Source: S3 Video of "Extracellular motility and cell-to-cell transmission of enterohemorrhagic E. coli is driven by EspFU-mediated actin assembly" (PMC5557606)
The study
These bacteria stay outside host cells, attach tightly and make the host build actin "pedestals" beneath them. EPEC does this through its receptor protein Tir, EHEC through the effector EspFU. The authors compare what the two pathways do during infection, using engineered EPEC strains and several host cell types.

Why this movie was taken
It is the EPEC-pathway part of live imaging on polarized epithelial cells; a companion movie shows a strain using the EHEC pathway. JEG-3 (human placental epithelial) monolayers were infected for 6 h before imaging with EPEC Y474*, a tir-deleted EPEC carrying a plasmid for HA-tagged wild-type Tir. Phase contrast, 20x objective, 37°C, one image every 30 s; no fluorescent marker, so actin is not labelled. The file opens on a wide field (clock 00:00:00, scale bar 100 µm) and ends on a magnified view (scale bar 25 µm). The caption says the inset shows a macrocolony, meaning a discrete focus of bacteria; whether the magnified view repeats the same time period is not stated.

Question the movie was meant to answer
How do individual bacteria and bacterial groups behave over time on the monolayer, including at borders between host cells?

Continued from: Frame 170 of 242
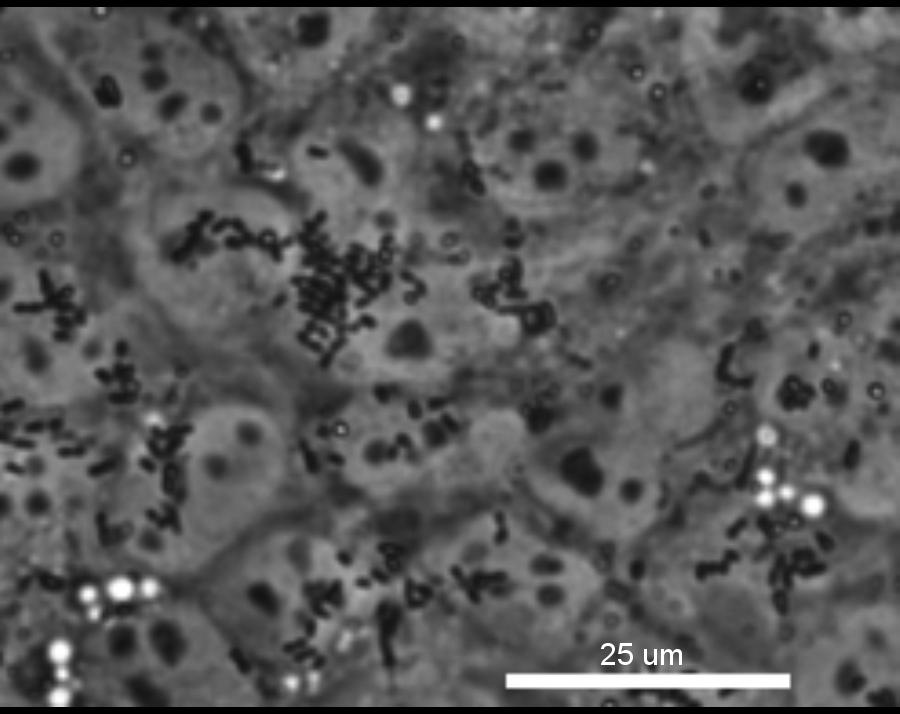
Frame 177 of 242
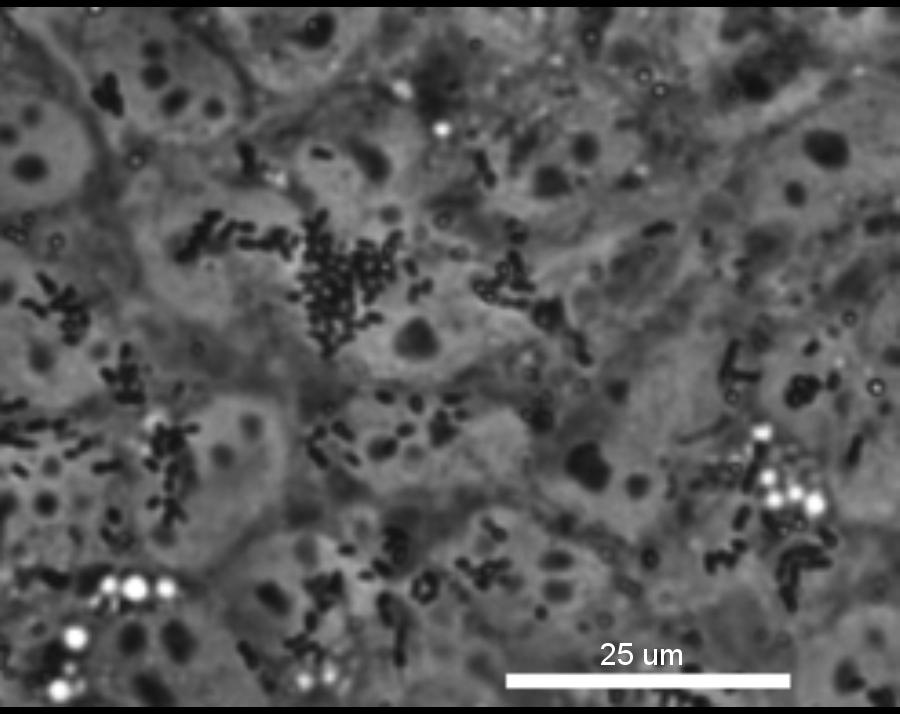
The attached EPEC keep changing partners locally, but this interval is mixed: one small group breaks up while the main macrocolony packs more closely. Left of the bean-shaped nucleus, the L I described curls into a hook within about 1.5 min, then separates into short, scattered rods. Over the central nucleus, rods also become shorter in outline and better spaced. Both fit bacteria tilting toward end-on as their pedestals shift, though a slight focus change could shorten some outlines.

The main macrocolony exchanges its open, branching edges for a denser lattice of short profiles, with its bridge still attached. So the opening I noted is reversible, and cohesion does not require fixed neighbours. The pair over the bottom nucleus tilts again, so its re-anchoring was temporary.

Near the lower-right vesicles, the zigzag chain is shortening into a fold and its end segment is coming free as a separate short rod, so division is close to releasing a daughter cell.

The host surface also moves: pale streaks sharpen and shift between the central and upper-right cells, probably membrane folds or cell margins, and several nuclei drift by under 1 µm. I see no resolved border crossing.

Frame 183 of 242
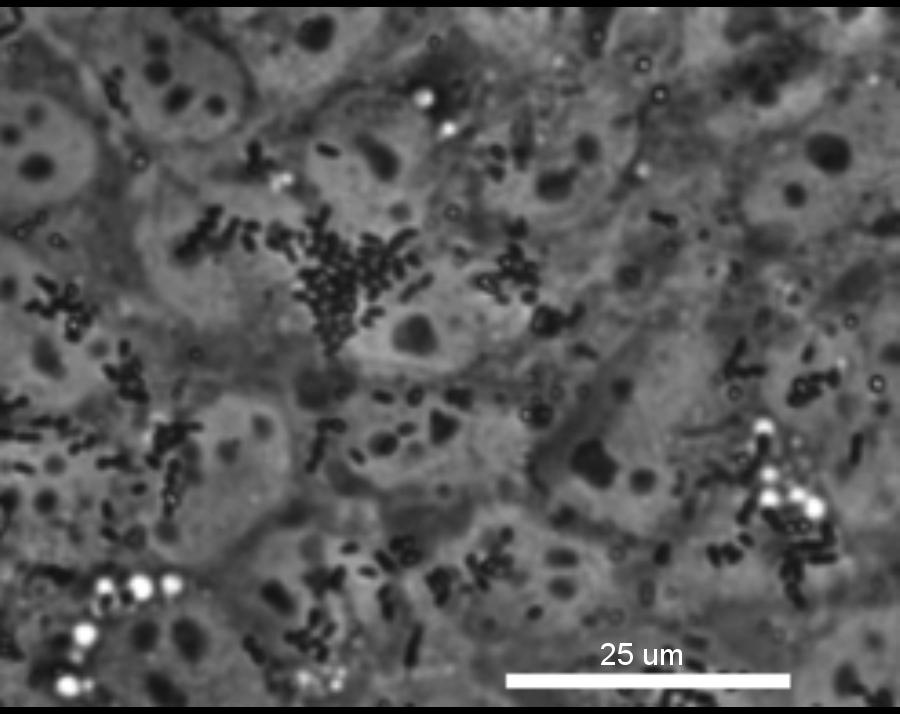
The attached EPEC keep separating and rejoining in small units, and a division is now resolved. Near the lower-right vesicles, the end cell of the zigzag chain stands clear of its sisters across a narrow gap, while the other segments fold side by side. The chain was one straight rod about 4-5 µm long, so its segments are daughters rather than bacteria that met.

Elsewhere contacts change by movement. To the right of the main macrocolony, the file of rods linking a small group to a dark round body holds for about 2 min, then shortens and parts by 3 min. The body stays round and about 3 µm across, so it is probably a host vesicle or cell fragment rather than a bacterial clump; rods beside it break away and another projects from it at a new angle. Beside the main colony, two offset short rods swing into an end-to-end line within about 30-60 s, so contact in a single frame is no proof of division by itself.

The nearby nucleolus barely moves, so local forces, probably pedestal tilting or membrane flow, act on individual bacteria. The main colony and its bridge keep their places, with no resolved border crossing. In the host, the pale streaks I noted fade, fitting transient membrane folds. A bright granule above the colony moves about 2 µm, mostly in the first minute, suggesting intracellular transport.

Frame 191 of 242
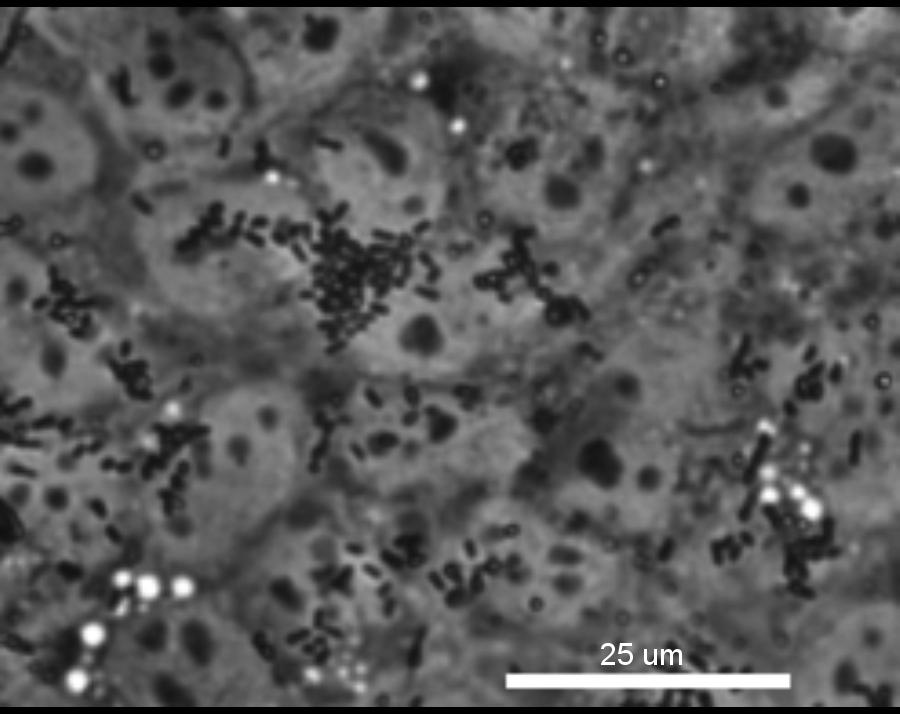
The attached EPEC keep remaking contacts they recently lost. To the right of the main macrocolony, the file that had parted re-forms: the small group stretches downward late in this roughly 4 min interval and meets the dark round body again. Rods over the nucleus at the bottom do the opposite, as a tight clump opens into separable rods reaching toward the neighbouring cluster. Nearby nucleoli shift by less than 1 µm, mostly together, so host drift cannot account for both. Independent tilting or extension of pedestals probably does, with local membrane flow still an alternative.

Near the lower-right vesicles, a kinked pair next to the divided chain straightens into a line within about 1.5 min and stays straight. That hinge was reversible, fitting an undivided pair. The chain itself behaves differently: its segments fold closer side by side and its end cell stays separate, as daughters do once their septa no longer hold them in line.

The main macrocolony remains dense, with loose outer rods and its bridge in place. Contacts turn over faster than the colony's footprint, and no border crossing is resolved.

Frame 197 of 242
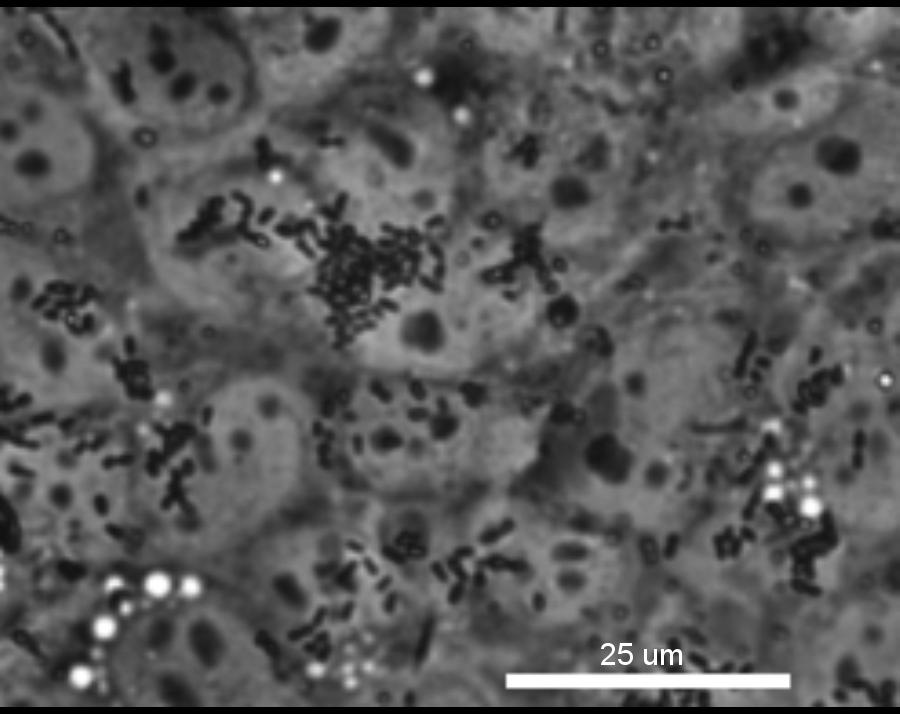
The attached EPEC are hinging within their groups, and the clump left of the bean-shaped nucleus shows it best. The rod at its upper tip lies flat along the clump for the first 30 s, swings progressively upward over about 2 min, and then stays steeply angled. Meanwhile the stacked rods below unfold into a forked chain by about 2 min. The nucleus shifts less than 1 µm as a whole, so drift cannot account for the different rotations. Pedestals that lengthen or tilt independently probably do, with local membrane flow still possible.

Right of that nucleus, a slanting chain becomes a vertical file of short profiles, as expected if rods tip toward end-on. Beside the main macrocolony, the file reaching the dark round body shortens again while the rods above it draw into a branching group, so the re-formed contact is already weakening. Near the lower-right vesicles, the daughters of the divided chain pack into a compact square, a small example of how growth on the surface makes a cluster. The main colony and bridge persist, with no resolved crossing.

In the host, the bright vesicles at lower left slowly spread apart, probably reflecting intracellular movement.

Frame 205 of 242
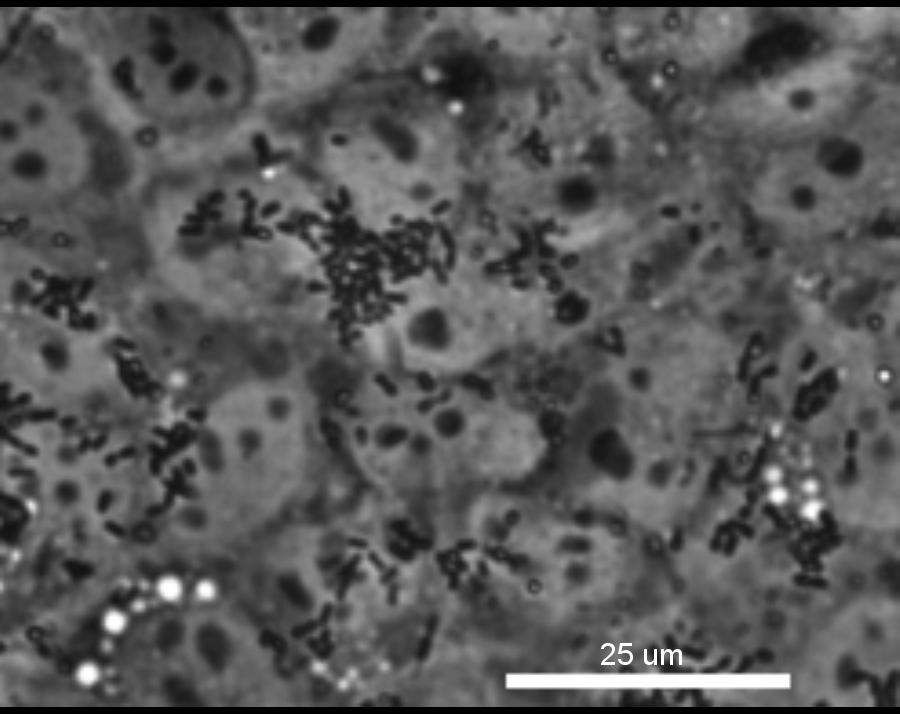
The attached EPEC are reshuffling in both directions at once, so groups a few micrometres apart do not behave alike. To the right of the main macrocolony, the branching group above the dark round body radiates as a star within about 1.5 min, then loosens into separable rods; the round body itself does not change. Meanwhile the spread chain between the two bottom nuclei draws into a compact cluster, and a group at the far right packs into a tight oval. Nuclei drift only about 0.5–1 µm, so opposite outcomes point to local forces, probably pedestals tilting or extending independently, with membrane flow still possible.

Right of the bean-shaped nucleus, the file of short profiles merges progressively over the 4 min into a dark oblique line along the central nucleus. The rods may be tipping back flat or being gathered by the host surface; its nuclear outline and pale streaks by the macrocolony sharpen late, and small focus shifts could contribute.

The main colony and bridge persist, and its dense part has clearly broadened since the start of the hour, as expected if its bacteria are dividing. No crossing is resolved.

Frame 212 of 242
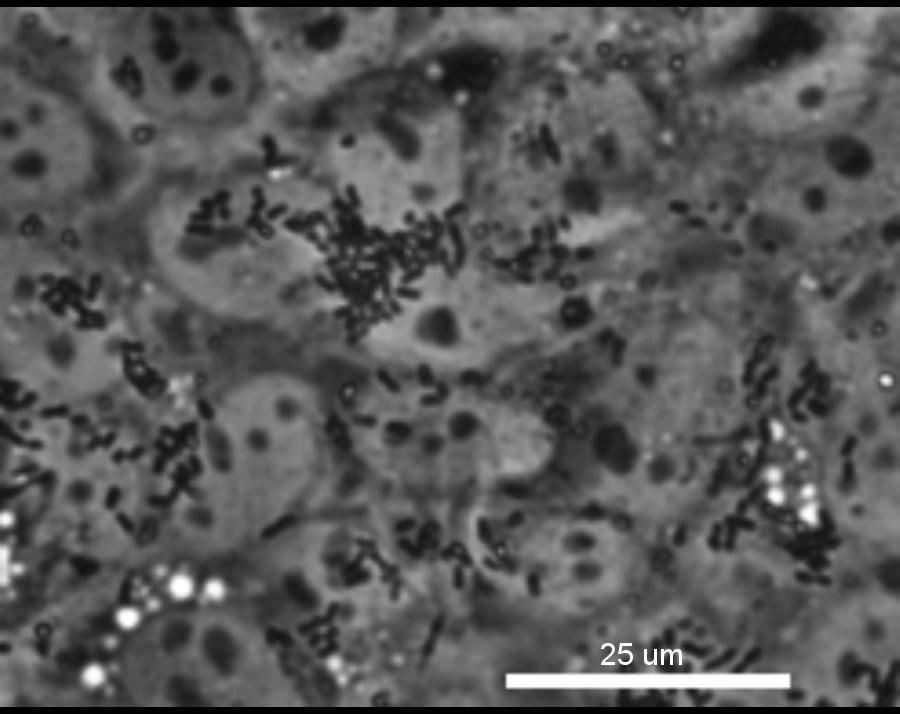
A new bacterium appears to be joining the colonized surface. At the lower-right edge of the bean-shaped nucleus, previously bare, a diffuse dark streak precedes a sharp rod about 3.5 µm long, possibly an undivided pair. It first lies nearly flat, turns almost upright within 30 s while shifting about 2 µm, then rocks past vertical and settles oblique over the next 1.5 min. Arrival from the medium fits best, though it could have moved in from another focal level. It pivots faster than most colony rods, probably because it is only loosely tethered before any firm Tir-intimin contact or pedestal forms.

Established bacteria keep rearranging: at that nucleus's upper-left edge, a flat rod tilts steeply, and the tight oval at the far right opens again. The star beside the main macrocolony loses its arms and becomes a loose band of short rods. The main colony and bridge persist, with no resolved crossing.

In the host, bright vesicles gather at the far left, probably by intracellular transport, and a curved pale fold sharpens beside the bottom-right nucleus.

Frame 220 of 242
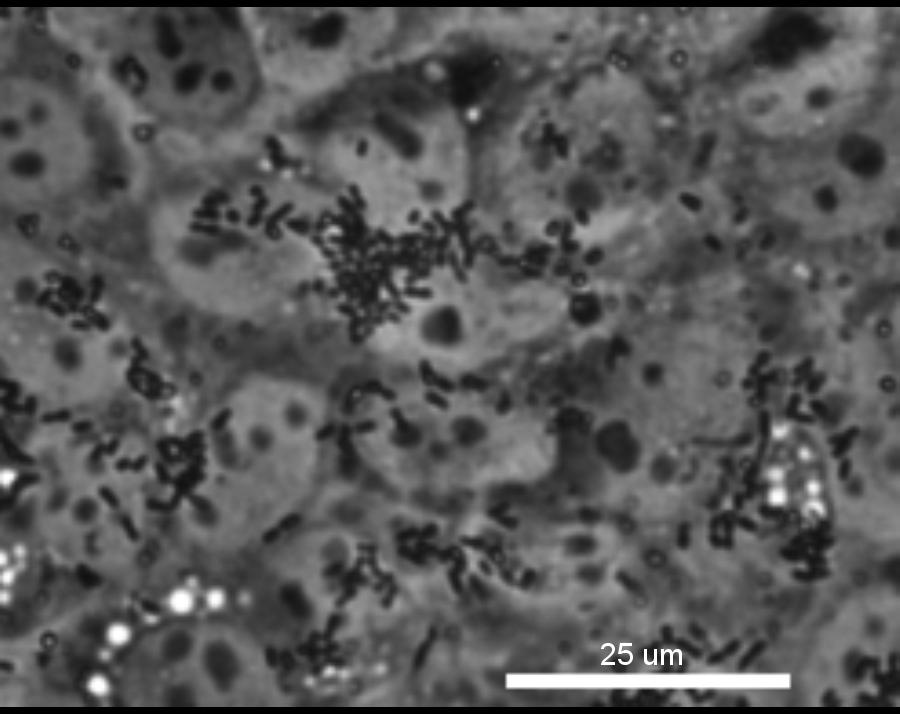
The new bacterium is staying attached but not yet holding a fixed orientation. Beside the bean-shaped nucleus, it swings to nearly upright within 30 s, sweeps to flat by about 2.5 min and ends oblique, yet its centre remains within about 2 µm. This strengthens the case for tethering: an unattached cell would probably have drifted away. A faint waist late on fits an undivided pair.

Established rods pivot more in place too. The steep rod at that nucleus's upper-left edge tips across to the opposite slant mostly within 1.5 min, and two separate rods farther left join into a straight line by about 3.5 min, again by rearrangement rather than division.

The host surface probably contributes elsewhere. The pale fold beside the bottom-right nucleus thins and disappears as neighbouring groups merge into a band, so its collapse may have drawn them together, although pedestals could also act.

The main macrocolony and bridge persist, and its right edge now nearly meets the former star, with no resolved crossing.

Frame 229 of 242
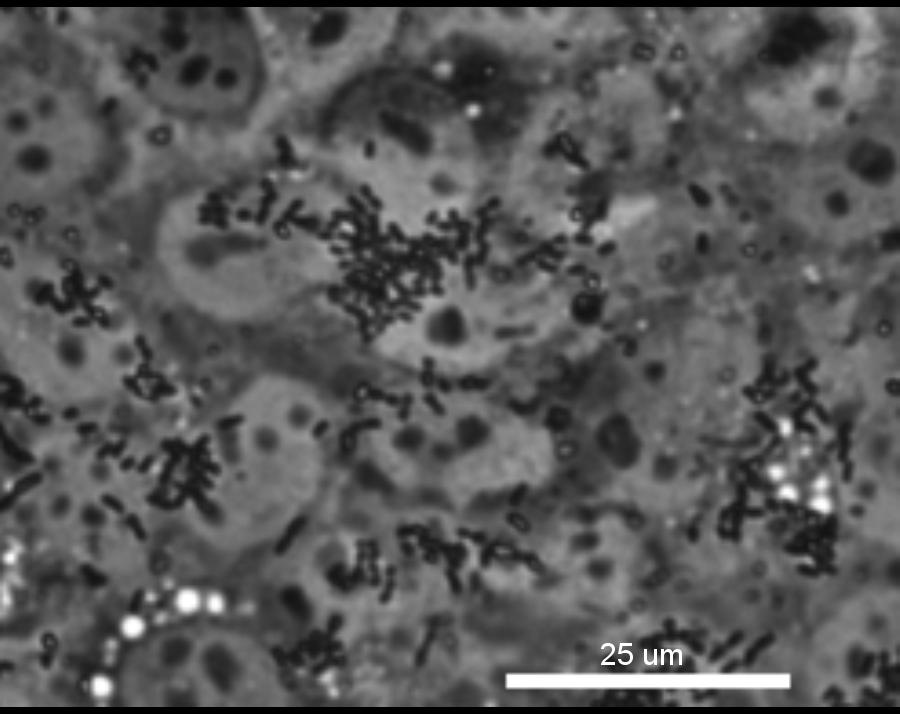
The macrocolony's newest contact has failed: its right edge, which nearly met the former star, is parted from it by a clear gap within about 1.5 to 2.5 min of this roughly 4.5 min interval. The former star then draws out into a slanting chain. A pale curved line shows on the host surface beside it around that time, probably a membrane fold or ruffle, so host movement may have helped pull the rods apart, although pedestals could also shift them. The main colony and its bridge hold, with no resolved crossing.

The new bacterium beside the bean-shaped nucleus dips to nearly flat about 1 min in, then returns to oblique and stays there, while its centre moves only about 1 µm, little more than the host nuclei drift. It no longer sweeps through upright, which may mean firmer attachment, although no pedestal can be seen. The steep rod at that nucleus's upper-left edge tips nearly flat, so settled bacteria still hinge.

In the last minute a blurred rod passes over the nucleus beneath the main colony. It moves several micrometres in 30 s and turns from steep to flat between frames, much faster than any colony rod, so it is probably an unattached bacterium drifting or swimming just above the cells.

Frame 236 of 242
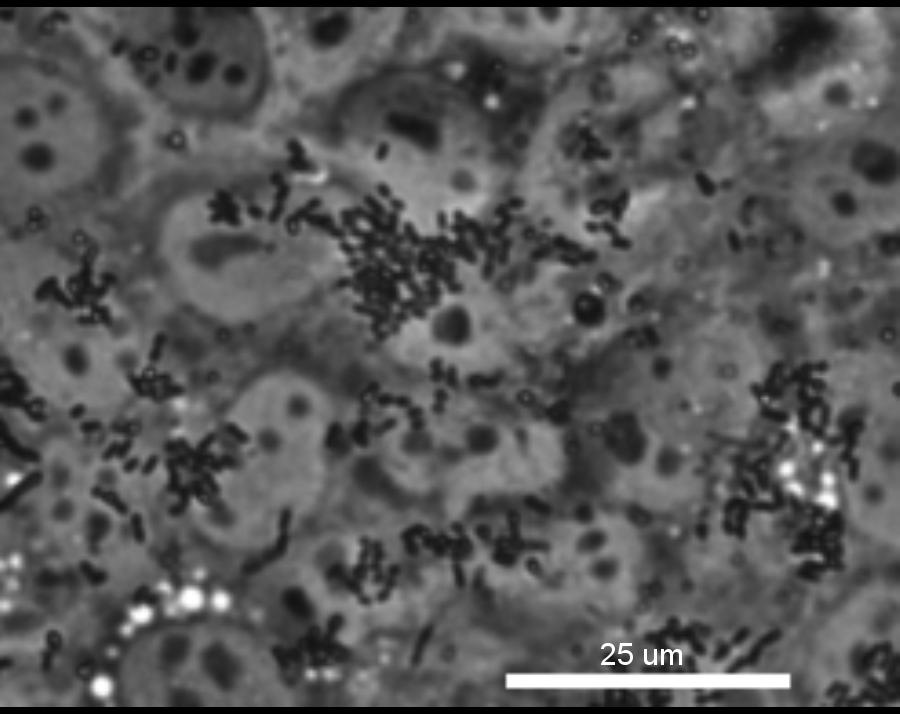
A second bacterium appears to be joining the newcomer beside the bean-shaped nucleus. A separate rod shows over the nucleus about 2.5 min into this 3.5 min interval, nears the newcomer, and by the end the two form a kinked line nearly twice the newcomer's former length. That is too fast for growth, so end-to-end contact again fits meeting rather than division; arrival from the medium is likely, but its route is unseen. The blurred rod beneath the main colony vanished within 30 s, so it was probably a passing, unattached bacterium or a brief change in focus.

Settled EPEC keep trading contacts. The slanting chain beside the main macrocolony reverses its slant over about 2 min and narrows the gap, while the dark clump above it opens into a branching file. Between the bottom nuclei, a band splits as its right part gathers into a star. Nuclei drift about 1 µm or less, so pedestals or local membrane flow must act on small groups separately. The main colony and bridge persist, with no resolved border crossing.

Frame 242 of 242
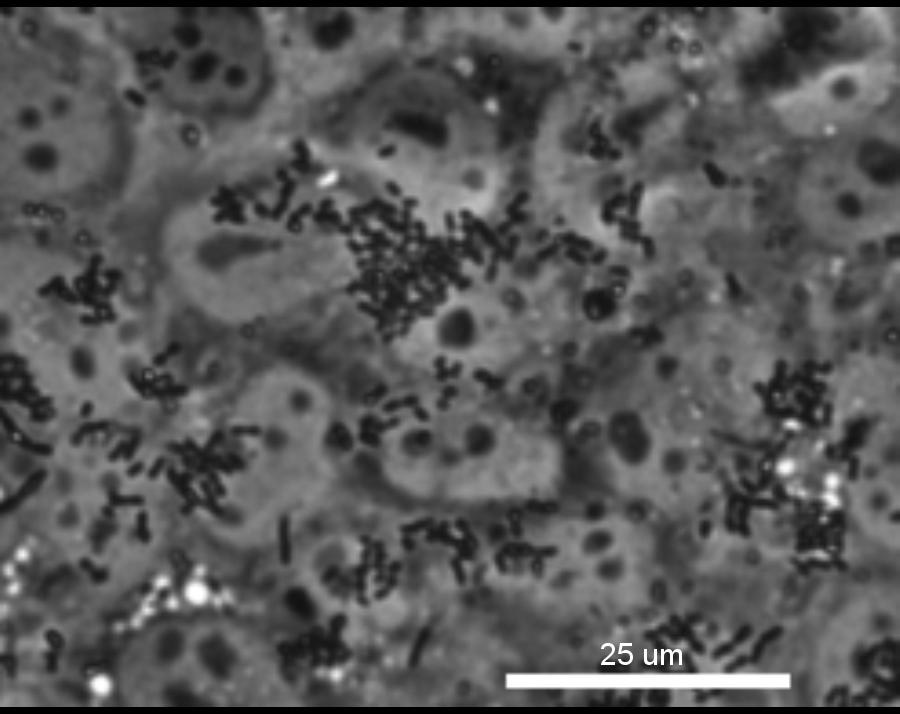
The second bacterium has not stayed with the newcomer beside the bean-shaped nucleus: within about 30 s their kinked line is reduced to the newcomer alone, and a blurred rod lies beyond it. I read this as joining too soon. The visitor was probably passing and never attached firmly, while the newcomer rocks a little about upright and is still held within a few micrometres of where it settled.

Established EPEC keep loosening locally. The clump left of that nucleus fans into separable rods, and the star between the bottom nuclei spreads into a comb-like row by about 2 min. Pedestal tilting or membrane flow could do either. A pale fold near the central nucleus lengthens, then fades, so the host surface is still moving. The last three frames are one held image, so their stillness is not arrested motility.

The main macrocolony and bridge persist to the end, and the dense patch now covers clearly more of the host surface than at the start of the hour. Neighbour contacts therefore turn over within minutes while the colony stays cohesive and grows, probably across two cells, though I never resolved a rod crossing a border.

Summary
EPEC stays outside the JEG-3 cells, held by intimin binding injected Tir. From other work, phosphorylated Tir Y474 recruits Nck, N-WASP and Arp2/3 to build actin pedestals (PMC6310289). Actin is unlabelled, so pedestals remain inferred here. The magnified half replays the same hour over part of the wide field, so frame 122 is minute 0 and the movie covers one hour, not two. In that hour, macrocolonies kept to their host cells, rods shuffled, and rod cover rose across the sheet. One rounded host cell went through anaphase and cleavage (15–27 min) and others re-spread, while a granular cell pulled away from its neighbours from about 40 min. Rods pivoted, paused, stepped about 2 µm and exchanged neighbours within minutes. Meanwhile the main dense patch widened from roughly 8–9 to 15 µm and its dark area grew about 1.5- to 2-fold, partly by meeting the group on its right. Division contributed: near the lower-right vesicles one straight rod became a four-segment zigzag (frames 156–162), released an end cell by frame 178 and folded into a compact square by 197–203. A rod appeared near frame 208 and stayed tethered.

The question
The movie answers partly. Individual bacteria are locally mobile but mostly restrained: they hinge and take short steps (frames 156–164, 197, 220). Groups are cohesive but not rigid, opening and re-forming contacts (170–191, 205–236), and they grow by division on the surface while staying in place. For borders the evidence is indirect. The colony lies over neighbouring nuclei, so it probably spans two cells, but junctions are invisible and I resolved no rod crossing. The companion EHEC-pathway movie shows a colony expanding over its host cell and rods beside a visible junction line, so borders can be seen in flatter cells by this method. From other work, macrocolonies arise from one adherent bacterium that multiplies and reaches neighbouring cells, and EPEC's are smaller than EspFU-driven ones (PMC6310289). One colony here cannot test that difference, and without a pedestal-deficient control I cannot say which movements need this pathway.

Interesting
First, growth and rearrangement are separable in time. Contacts turn over in minutes, while one rod took about ten minutes from first kink to freeing a daughter. A colony's spread over an hour may therefore come largely from division, with local motility setting its shape. Confidence is good for the division, moderate for its share. Single-cell tracking with a Y474F strain would test it.

Second, the colony travels with a moving host sheet. Nuclei shift by unequal amounts and directions; the nucleolus beside the colony moves about 8 µm, and the colony moves with it. Tissue flow may carry attached bacteria and distort speed measurements. The two scale bars disagree by about a quarter, so distances are approximate. Pale surface folds also come and go as groups part or merge (177, 220, 224); membrane ruffling could reshape colonies without pedestals, with low confidence because focus contributes. Labelled membrane and actin, with Arp2/3 inhibition, could separate the causes.

Third, the newcomer beside the bean-shaped nucleus swings through all angles, then less, while staying nearby (208–240), whereas other loose rods pass within a minute. Tethering may precede firm Tir-intimin anchoring. Confidence is moderate for tethering, low for the sequence. Fluorescent bacteria with a Tir-injection and actin reporter, compared with intimin mutants, would test this.

